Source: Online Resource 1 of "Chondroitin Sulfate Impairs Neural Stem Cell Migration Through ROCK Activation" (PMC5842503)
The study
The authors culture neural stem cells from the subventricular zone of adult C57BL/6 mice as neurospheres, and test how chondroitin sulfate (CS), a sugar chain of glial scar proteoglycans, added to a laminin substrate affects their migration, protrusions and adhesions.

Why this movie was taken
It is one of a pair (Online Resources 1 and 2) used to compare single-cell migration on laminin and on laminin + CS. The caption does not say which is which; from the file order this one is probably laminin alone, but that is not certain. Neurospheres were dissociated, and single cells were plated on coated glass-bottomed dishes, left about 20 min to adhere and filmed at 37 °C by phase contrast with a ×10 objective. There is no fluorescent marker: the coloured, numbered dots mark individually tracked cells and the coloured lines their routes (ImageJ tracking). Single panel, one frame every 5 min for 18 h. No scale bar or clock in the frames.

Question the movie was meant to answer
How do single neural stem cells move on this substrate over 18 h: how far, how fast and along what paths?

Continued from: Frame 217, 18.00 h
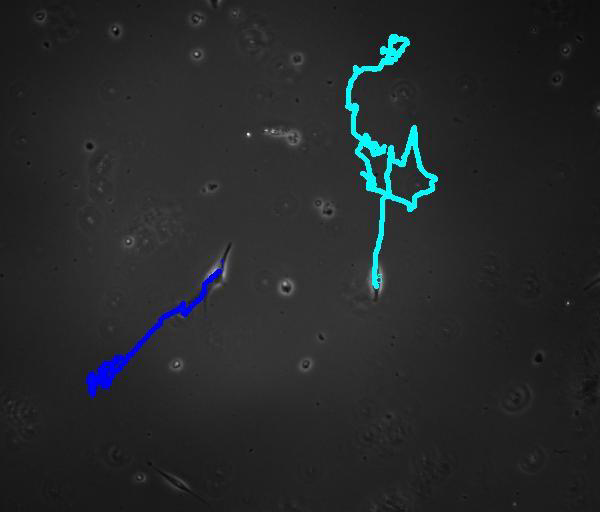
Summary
These adult SVZ neural stem cells move by extending a process, anchoring it, then drawing the body along it. Integrin adhesion, Rac-driven actin and myosin II probably power the cycle, but none was visualised.

For the first 0.25 h the cells stayed put and reshaped their edges. By 2.42 h they had polarised. Cell 1 was held between opposing processes, cell 4 shuttled along one axis, and cell 3 turned and followed its new process. Fronts then kept changing: cell 3 looped back on itself until about 10 h, cell 5 repeatedly paused and turned, and cell 1 advanced from about 3.5 h but slipped back by 7.0 h. Cell 4 ran for about 2.5 h from 6.5 h and was round by about 9.7 h. It shifted once more at 14.4 to 14.7 h, slipped back slightly, then dimmed abruptly at about 15.7 h, so it probably died. Sustained runs came later: cell 3 from about 10.4 h, with a setback at 12.4 to 13.4 h, cell 1 slowly from about 11 h and faster from 13 h, and cell 5 from about 15 h. By 18.00 h, cells 1 and 5 were still migrating and cell 3 was leaving the field.

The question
The movie answers this partly. Paths are clear: cells alternate runs with stalls, turns and reversals. From the routes, cell 5 ended roughly ten early-body diameters from its start, over a path about three times longer (18.00 h). Cell 1 ended about seven away, most of it gained after 13 h, over a path at least twice as long. Cell 4 had moved about four by 10.08 h. Cell 3 was only two away at 10.08 h, seven at 14.75 h and ten when its tracking ended at the field edge, so its total is a minimum. Averaged along their paths, the cells covered about 1 to 1.7 body diameters per hour, slowest for cell 1, with marker jitter included. Cell 5 reached about 2.4 per hour between 16.50 and 17.33 h. Without a scale bar I cannot give µm/h. Four cells, an uncertain coating and no comparison leave CS's effect unanswered.

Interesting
First, cells 1, 3 and 5 all became more persistent late. They may have conditioned the matrix, recovered from dissociation or begun neuroblast-like differentiation. I am moderately sure of the pattern, but cell 4 is an exception and the cause is unknown. Track more cells on fresh and conditioned laminin, then stain for GFAP and doublecortin.

Second, cell 1's opposing processes and its side branch at about 15.5 to 16.1 h accompanied stalls, suggesting a mechanical tug-of-war. After it lost a rival process at about 10.5 h it crept forward at roughly half a diameter per hour, doubling after 13 h. Yet another side branch after 17 h did not stop it, so my confidence in the cause is low to moderate. Cut single processes by laser while measuring traction and imaging paxillin.

Third, cell 5 (about 6.9 to 7.2 h) and cell 3 (12.4 to 13.4 h) put out processes across their heading, withdrew them, then resumed nearly the same direction. Internal polarity memory or a substrate track could explain this. My confidence is low, since cell 5 also turned after similar pauses. Image the centrosome through pauses, perturb microtubules and test uniform substrates.

